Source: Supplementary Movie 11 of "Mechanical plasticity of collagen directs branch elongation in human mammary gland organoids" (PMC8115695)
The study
The authors embed single primary human basal mammary epithelial cells, isolated from reduction mammoplasties of healthy women, in floating gels of rat-tail collagen type I (1.3 mg/ml). The cells grow into branched multicellular organoids over about 14 days. The authors film the cells and the surrounding matrix, and test how the two act on each other mechanically.

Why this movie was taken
It follows the collagen and the cells together, close up, at one part of an organoid. White/grey is fluorescently labelled collagen (Atto 488-labelled collagen mixed with unlabelled collagen). Red is sirDNA, a live dye for nuclei. No drug treatment is mentioned for this movie, and the organoid's age is not stated. Single panel, confocal, 10 min between frames; the printed clock runs from 0 to 960 min (16 h). Scale bar 50 µm. A white ellipse drawn on the image marks a fixed region; the authors' text does not explain it.

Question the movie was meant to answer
How do the cells and the collagen around them change in position, shape and arrangement over time, and does this differ between places around the organoid?

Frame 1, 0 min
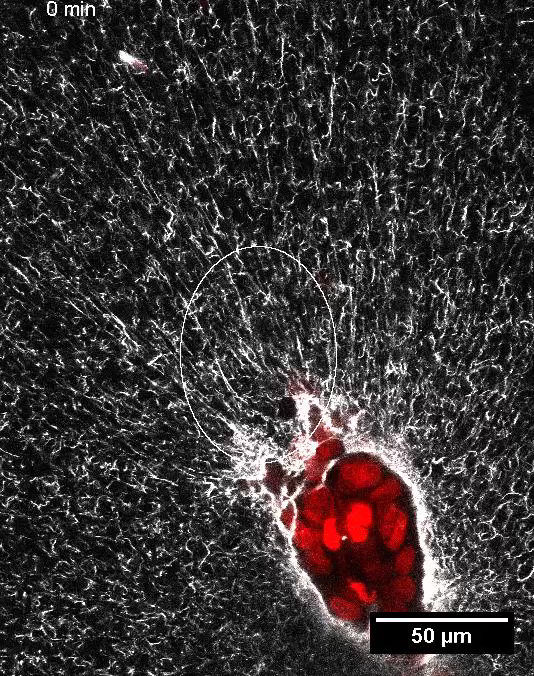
This is the end of a mammary organoid branch: basal epithelial cells packed together and growing through a mesh of collagen I fibres. Such cells grip fibres through integrins and pull with actomyosin. In collagen gels generally, pulling draws fibres in and lines them up along the tension, and aligned fibres then give cells a stiffer track to advance along. The movie asks how this exchange plays out over 16 h, and whether the front of the branch treats its matrix differently from the flanks.

The branch already looks strongly polarised. Its body holds about a dozen or more closely packed sirDNA-stained nuclei inside a smooth, dense collagen shell, probably fibres compacted by earlier pulling and by the growing cell mass. At the front, a few smaller, weakly stained cells or cell extensions leave that rounded body and reach into tangled, concentrated collagen, with one strand of collagen running between them and the main mass. Ahead of them, fibres fan outward for roughly 100 µm, converging on these cells, whereas beside the left flank they stay short and randomly oriented. That pattern suggests traction focused at the front, though one frame cannot show force. A few very bright, compact nuclei in the body may be dividing or dying; later frames should help decide.

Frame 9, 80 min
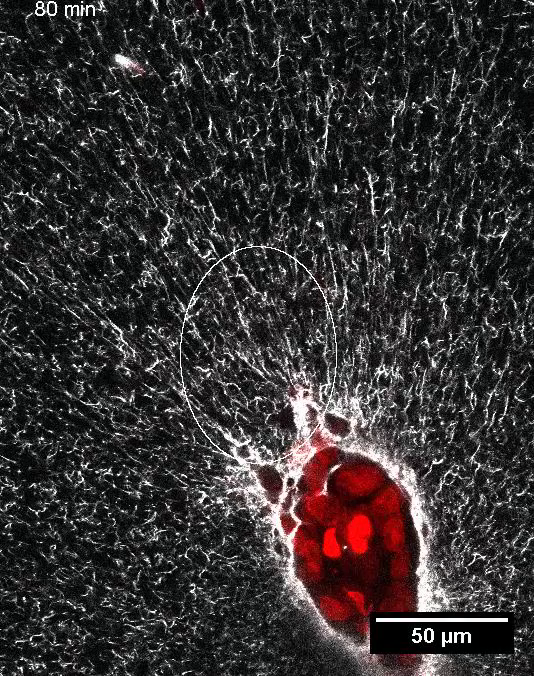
The cells at the front are rearranging within their collagen while the branch as a whole holds its position. The rounded body moves little in 80 min, and the fibre fan keeps its layout, so there is no clear net advance or strong inward haul yet. On the right side of the front, a hazy patch becomes a distinct, weakly stained pocket rimmed by collagen, mostly after about 40 min. The pocket on the left also becomes more sharply outlined as the tangled collagen around it opens into loops. These pockets are probably cell bodies or protrusions pushing fibres aside and bundling them into their margins. Local collagen cleavage or movement into the focal plane could look similar. Along the flanks, the smooth shell hardly changes, so remodelling is concentrated at the front.

The two brightest nuclei in the centre keep nearly the same shape and place throughout, which argues against ongoing division. They may be condensed, dying nuclei or simply retain more dye.

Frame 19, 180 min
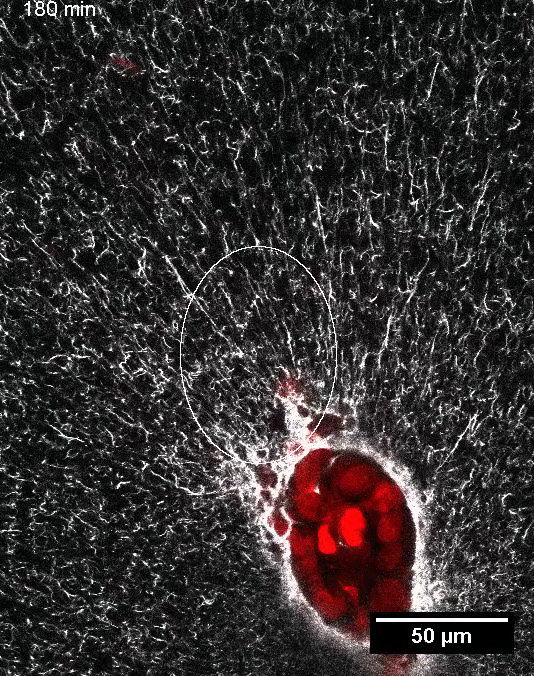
The front cells remain anchored at one place in their collagen niche, and the branch makes no advance. At the foremost end of the central collagen strand, a faint sirDNA patch brightens from about 100 min without moving farther out. That fits stained cell material entering the slice better than a cell migrating into the base of the fibre fan. The right pocket changes from rounded to elongated and irregular, mainly after 130 min. The left one shrinks and breaks into smaller spaces ringed by collagen, most clearly after 150 min. Protrusions extending and withdrawing could do this.

However, the fibres ahead also change identity around 140 and 180 min, so the optical slice has moved in depth while both pockets changed; a slice crossing a fixed, irregular surface would look much the same. The body's small shift is shared by the gel, so it is drift. The overall fan and smooth flank shell persist. The two bright nuclei remain unchanged, further weakening the case for division.

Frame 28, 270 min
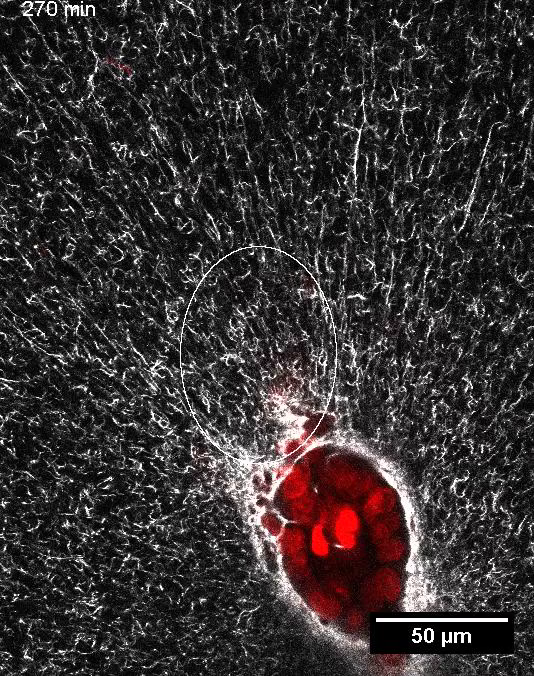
The front cells gain almost no ground, and the optical slice is passing through them as they work. The foremost sirDNA patch is compact at about 200–240 min, then weakens by 260 min and is diffuse at 270. It could be a leading extension pulling back, but a stained structure entering and then leaving the slice would behave in the same way, and the patch never moves outward.

Just behind it, stained profiles become clearer in the narrow collagen gap between the body and the right pocket. This suggests the front cells remain connected to the main mass, rather than having escaped alone. On the left flank, a rounded pocket widens by about 220 min and is split into small collagen-ringed spaces at 270.

That split coincides with an abrupt change of fibre identity between 260 and 270 min, so it cannot be read as the cells relaxing their matrix. The radial fan nevertheless persists, consistent with maintained tension or lasting realignment. A faint sirDNA spot about 40 µm ahead is visible from roughly 190–210 min but stays put; its origin is unclear.

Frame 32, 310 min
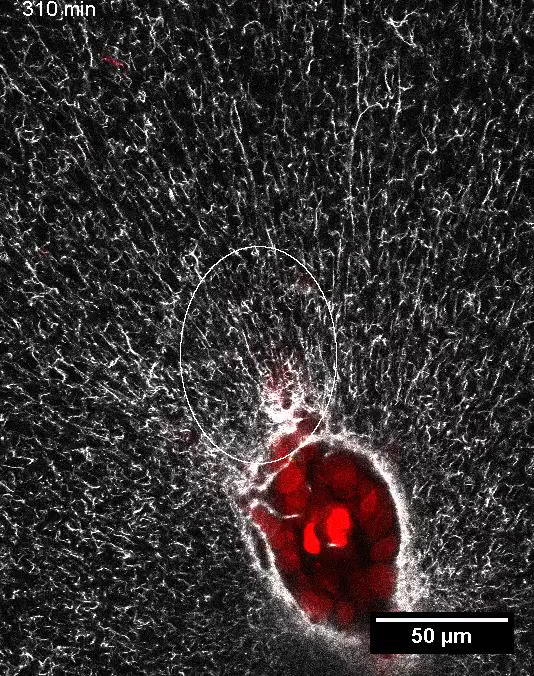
Cells along the left front margin are joining up with the main mass, while the front keeps working without advancing. At 270 min a stained profile on the left flank sat in its own collagen ring; from 280 min its inner wall is gone and the profile runs into the body, leaving one collagen strand indenting the cell mass like a cleft. The cells probably pushed this thin partition aside or reeled it in, though cleavage or a tilt out of the slice could look similar.

In the gap behind the front, the stained patches gradually broaden into a nearly continuous band as the right pocket narrows, supporting the view that the leading cells stay connected to the body and shift together. Nuclei along the right flank also change outline and spacing inside a persistent shell, suggesting that cells move within it.

Foremost collagen shows new small gaps at 310 min, but long fibres switch abruptly after 300 min, indicating another focal shift. The fan persists. The body shifts slightly leftward, partly through drift.

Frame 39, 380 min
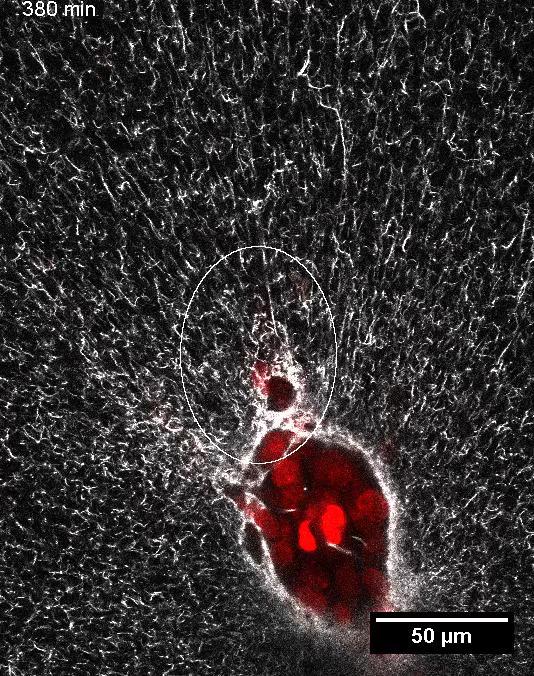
A rounded space, probably belonging to a leading cell, comes into view in the compacted collagen just ahead of the branch, while the main mass still gains little ground. From 320 to 340 min, a small gap becomes a weakly stained pocket bordered by dense collagen; it looks smaller at 360–370 min and is about 11 µm across at 380. A cell body or thick protrusion pushing fibres aside would open such a space. But the slice has been moving through the gel, and the pocket's shrinkage and return within 20 min end at a sharp change of fibre identity, so much of this may be the slice cutting a rounded cell at different heights, away from its brightest chromatin. Beside it, scattered sirDNA signal gathers into a clearer patch, perhaps part of a neighbouring leading cell.

At 380 min, a narrow tract of tangled collagen reaches about 30 µm into the fan, which could be fibres bundled by pulling along the front's axis. It appears in one step, along with new strands inside the body, so the same shift may have revealed it. The flank pocket also looks wide at 340 and 380 min and narrower between, as expected if both pockets follow the slice.

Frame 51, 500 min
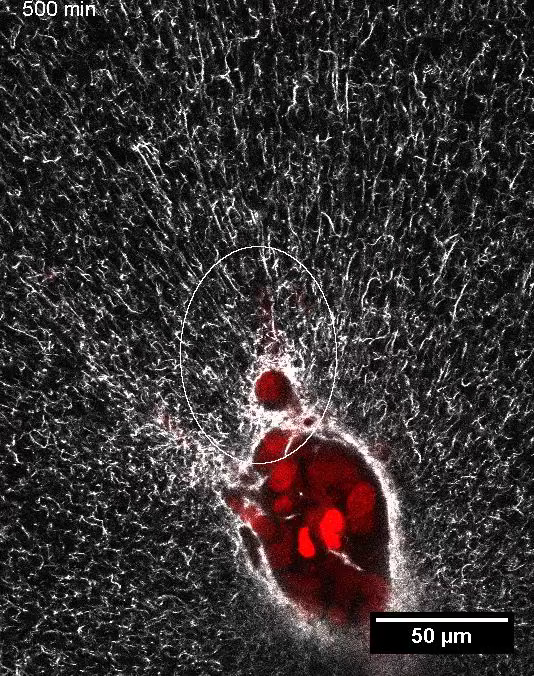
The front of the branch is led by at least one whole cell, now showing its nucleus, and the collagen ahead has begun to slide back toward it. sirDNA fills most of the rounded space ahead of the body, leaving a darker rim, probably cytoplasm, on the side toward the branch. The change comes mainly between 420 and 440 min, when distant fibres also switch, so the slice probably moved onto the nucleus. This favours a cell body over a protrusion, and the sirDNA patch beside the pocket may belong to this same nucleus.

Fibres ahead approach the body by about 2–3 µm, mostly between 380 and 420 min, while individual fibres can still be followed. Traction from the front would do this, although inclined fibres crossing a moving slice could add to it. The leading cell makes no clear advance, and a faintly stained tract still reaches into the converging fan, as if a slender extension gripped it.

Inside the body, the right-flank nucleus elongates, while granular sirDNA clumps at the centre-left from about 420 to 470 min give way to a small, round nucleus by 480. Division, death or movement through the slice could explain that; no sister nucleus is evident.

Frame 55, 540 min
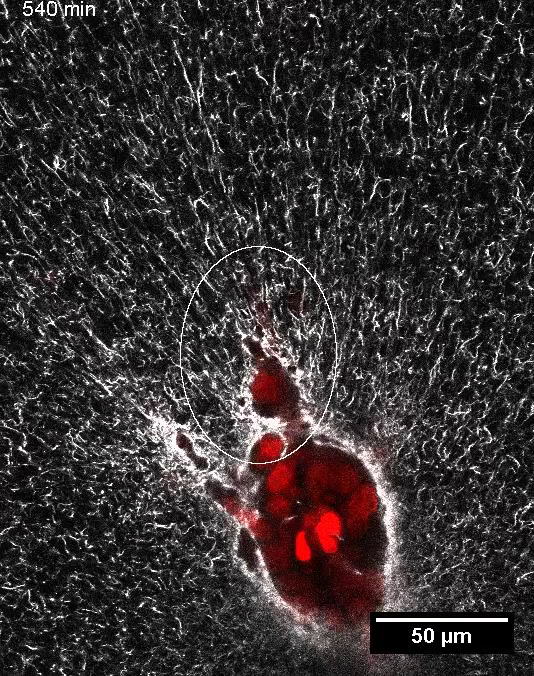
The branch now appears to be working its matrix at two places: around the leading cell, and along a second tract leaving its left shoulder. There, compacted collagen brightens into a band, and small holes at 510-520 min enlarge and join by 540 into a pinched, weakly stained space about 15 µm long. Straight fibres extend outward from its tip. This is probably a cell extension squeezing through and bundling fibres, so the earlier view that remodelling is confined to the front now looks too narrow.

The leading nucleus barely moves, but the cell's space widens and tapers forward, while a small hole ahead of it becomes an elongated gap at 540. The cell is probably extending a protrusion before its nucleus follows, still joined to the body by faintly stained material.

Local cleavage could contribute. Because distant fibres also change, and both sites open together, slow movement of the focal plane could explain part of this apparent growth.

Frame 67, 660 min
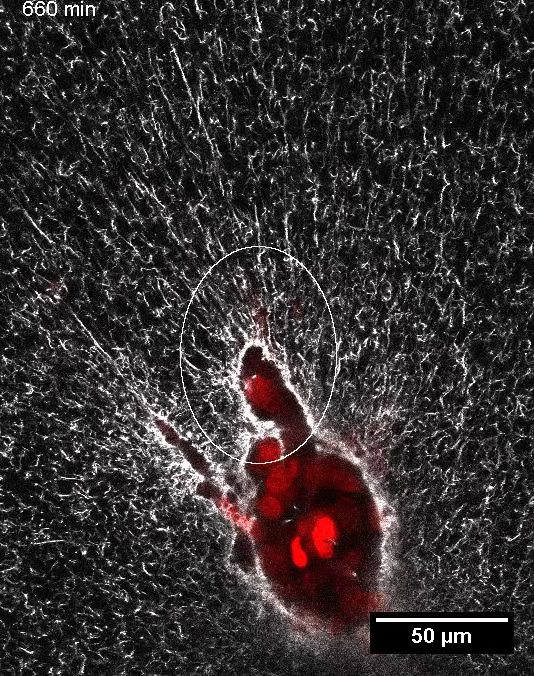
The leading cell and the main mass now appear in one collagen-lined channel, so what looked like a separate chamber is a finger about 40 µm long. The hazy collagen across its neck gives way to a clear, faintly stained passage by 620 min and is widest at 660. At 640 min the neck is partly hidden again, just when fibres last seen around 440–500 min return to the slice. The passage therefore probably existed at a neighbouring depth already, and the leading cell was joined to the branch throughout. The small space ahead also merges with the cell's own, and fibres line the finger in a dense rim much like the body's shell, consistent with collagen displaced to its sides; cleavage may help. The nucleus stays in place and the finger's tip has hardly advanced.

At the left shoulder, the extension becomes a slim, straight channel, its tip roughly 7–10 µm farther out by 620 than at 560. At 660 it points along a straight fibre about 50 µm long, which suggests tension on that axis. It too shortens at 580–610 and 640 min as the slice shifts, so the extent of growth is uncertain.

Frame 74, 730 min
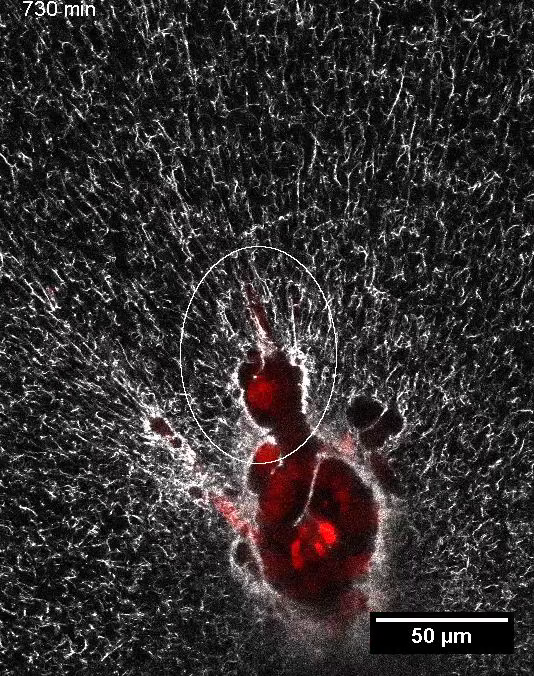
The finger shows a broad, blunt front at this depth, while the right shoulder proves less quiet than earlier notes implied. The tapered tip becomes blunt and scalloped by 700 min and stays broad through 730, with no advance of the nucleus. Leading cells may be spreading there, but fibres change identity at 690 and again at 720 min, so the slice may simply have reached a wider part of the finger. A stained tract enters the fan from a dense collagen knot at the tip, as if an extension were gripping fibres there.

At the right shoulder, two rounded, almost unstained pockets lie beyond the shell, divided by a thin collagen strand. They could be cell extensions or cell bodies cut away from their nuclei. A collagen strand also splits the upper body between cell groups. Pockets and strand appear by 700, fade at 710 and return at 720, so a shifting slice is revealing much of this. The left channel's break-up and the central nuclei's clumpier look may share that cause.

The body is therefore probably partitioned by collagen at some depths, weakening the 310-min reading that cells had merged with it.

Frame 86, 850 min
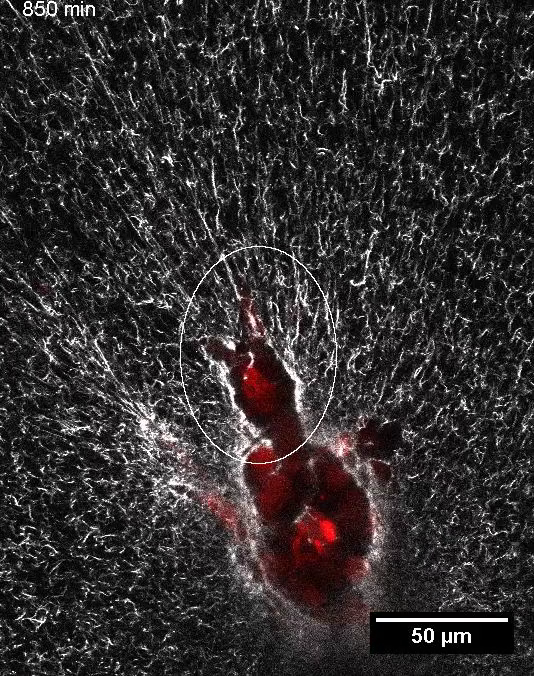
The leading cells push out sideways as well as forward, and collagen ahead slides back toward the branch. A small hole at the left front corner of the finger becomes a rounded space by 810 min, then a lobe at 830, and reaches about 11–13 µm out by 850, edged by collagen. Most of this happens from 760 to 830 min, while the distant fibres stay the same, so a real new protrusion displacing or bundling fibres is likely, perhaps helped by cleavage.

Meanwhile, fibres ahead of the finger and beside its right flank approach the body by about 2–4 µm. With the forward extension held in line with long, straight fibres, this fits gripping and pulling. The finger's nucleus shifts forward by only about 2 µm, so exploration still outpaces migration. The blunt front seen at 730 is tapered from 760 on, in one step with a focal shift, so it need not have been reshaped.

At the right shoulder, the strand between the two pockets breaks at about 790 min and the pockets change outline within 10–20 min, again while distant fibres are steady; soft, bulging cell extensions would do this. Their shrinkage by 850, the loss of the left channel's openings and the fading strand inside the body come with renewed slice movement.

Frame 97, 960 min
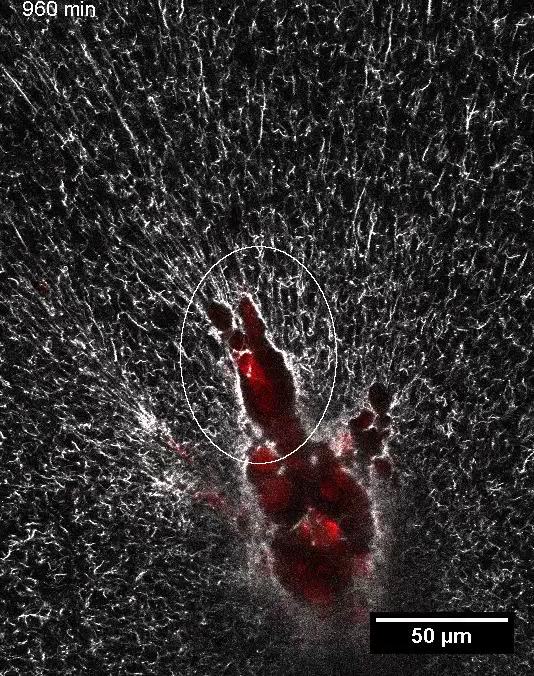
The leading cell's nucleus begins to follow its extension as the narrow forward tract becomes a wider, cell-filled spike, making the finger about 60 µm long. Stained material broadens at the spike's base by 890 min and a sharp collagen rim encloses most of it by 920, while its tip stays near its 850-min position. So the extension probably widened an existing track, displacing fibres to its sides, perhaps with cleavage. The nucleus stretches along this axis and its centre moves about 5 µm forward, its rear lagging. Fibres ahead and to the right still approach the branch by about 1–3 µm, as expected if cells keep pulling; those to the left no longer do.

The left front lobe, which I called a growing protrusion, breaks into small pockets by 900; a rounded, almost unstained one appears about 13 µm farther forward at 920 and persists. At the right shoulder, a beaded chain extends outward from 890, shrinks at 920 and returns by 940. These could be bulbous, nucleus-free extensions squeezing between fibres, though focal shifts contribute.

Over 16 h, clear remodelling is strongest at the finger and shoulders, while the body holds its position and the fan persists. The body's nuclei have dimmed while the leading nucleus has not, so the slice has left the body's middle rather than the dye bleaching.

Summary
Mammary epithelial cells at the front of this branch work inside fibre-lined spaces while the collagen ahead is drawn toward them. In such gels, cells generally pull through integrins and actomyosin; the fibre fan, present at 0 min and still there at 960, fits maintained tension or lasting realignment. Until about 310 min, collagen ahead made no net approach. From then to 960 min it moved roughly 7–11 µm toward the body, mainly at about 380–420 and after 730 min. A leading cell with its nucleus came into view at 420–440 min, through a focal shift. By 660 min its space and the body appeared as one finger of about 40 µm, and a cell-filled spike made it about 60 µm by 960. Its nucleus was stationary from about 520 to 760 min, then stretched and moved about 7 µm forward. A side lobe grew at 790–850 min while distant fibres were steady. Channels also appeared at the left shoulder (510–740 min, later faded) and a beaded chain at the right (890–960). The slice travelled one way through the gel: the fibres in view are replaced every 2–3 h, with only brief returns such as 640 min. Much of the finger's apparent joining and lengthening was therefore probably revealed rather than made.

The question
The movie answers it partly. Cell-filled extensions change most at the front and shoulders, where collagen forms dense rims: around the finger (500, 660 and 960 min), the left channel (660) and the right beaded chain (960). This fits fibres being displaced to the sides, as in the collagen cage described around such branches (PMC10903482). Collagen motion also differs by place: fibres ahead and to the right approach the body most, those to the left less, and those beside the lower left flank only about 1–3 µm. It persists between frames in which the same fibres can be followed, which argues for real inward pull; inclined fibres crossing a moving slice could inflate it. Fibres are straight and converge ahead of the front and left shoulder, but short and disordered beside the lower left flank (0, 660, 960). The body holds its position; the shell's late blurring prevents a firm claim that it is unchanged. Force is not measured, and displacement and cleavage remain unseparated.

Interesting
1. The finger's extension precedes its nucleus, which holds still for about 4 h and then stretches forward (760–960 min). Moving the nucleus through dense collagen may limit invasion; in other cells, narrow pores make the nucleus an obstacle (PMC6627020), and blocking metalloproteinases stalls invasion in this organoid system (PMC10903482). I am moderately sure of the lag, less of its cause. Z-stacks with a membrane label, with collagen density, myosin or metalloproteinase activity varied, would test it.

2. Two central nuclei stay very bright and compact from 0 to at least 660 min without dividing, and a second film of apparently the same branch shows the same pair over 10 h. They may be dying, hold condensed chromatin, or retain more dye; uneven staining with this dye is evened out by an efflux blocker in one cell line (PMC4600740). Their persistence is clear; its cause is not. A caspase reporter, a histone-fluorescent protein and an efflux inhibitor would separate these.

3. Collagen strands lie within the body's outline, clearly at 500 and 730 min. They may be partitions between cell groups, trapped during growth, or surface folds cut by the slice. I favour neither strongly. Fast z-stacks with membrane, basement-membrane and cell-junction labels would decide.

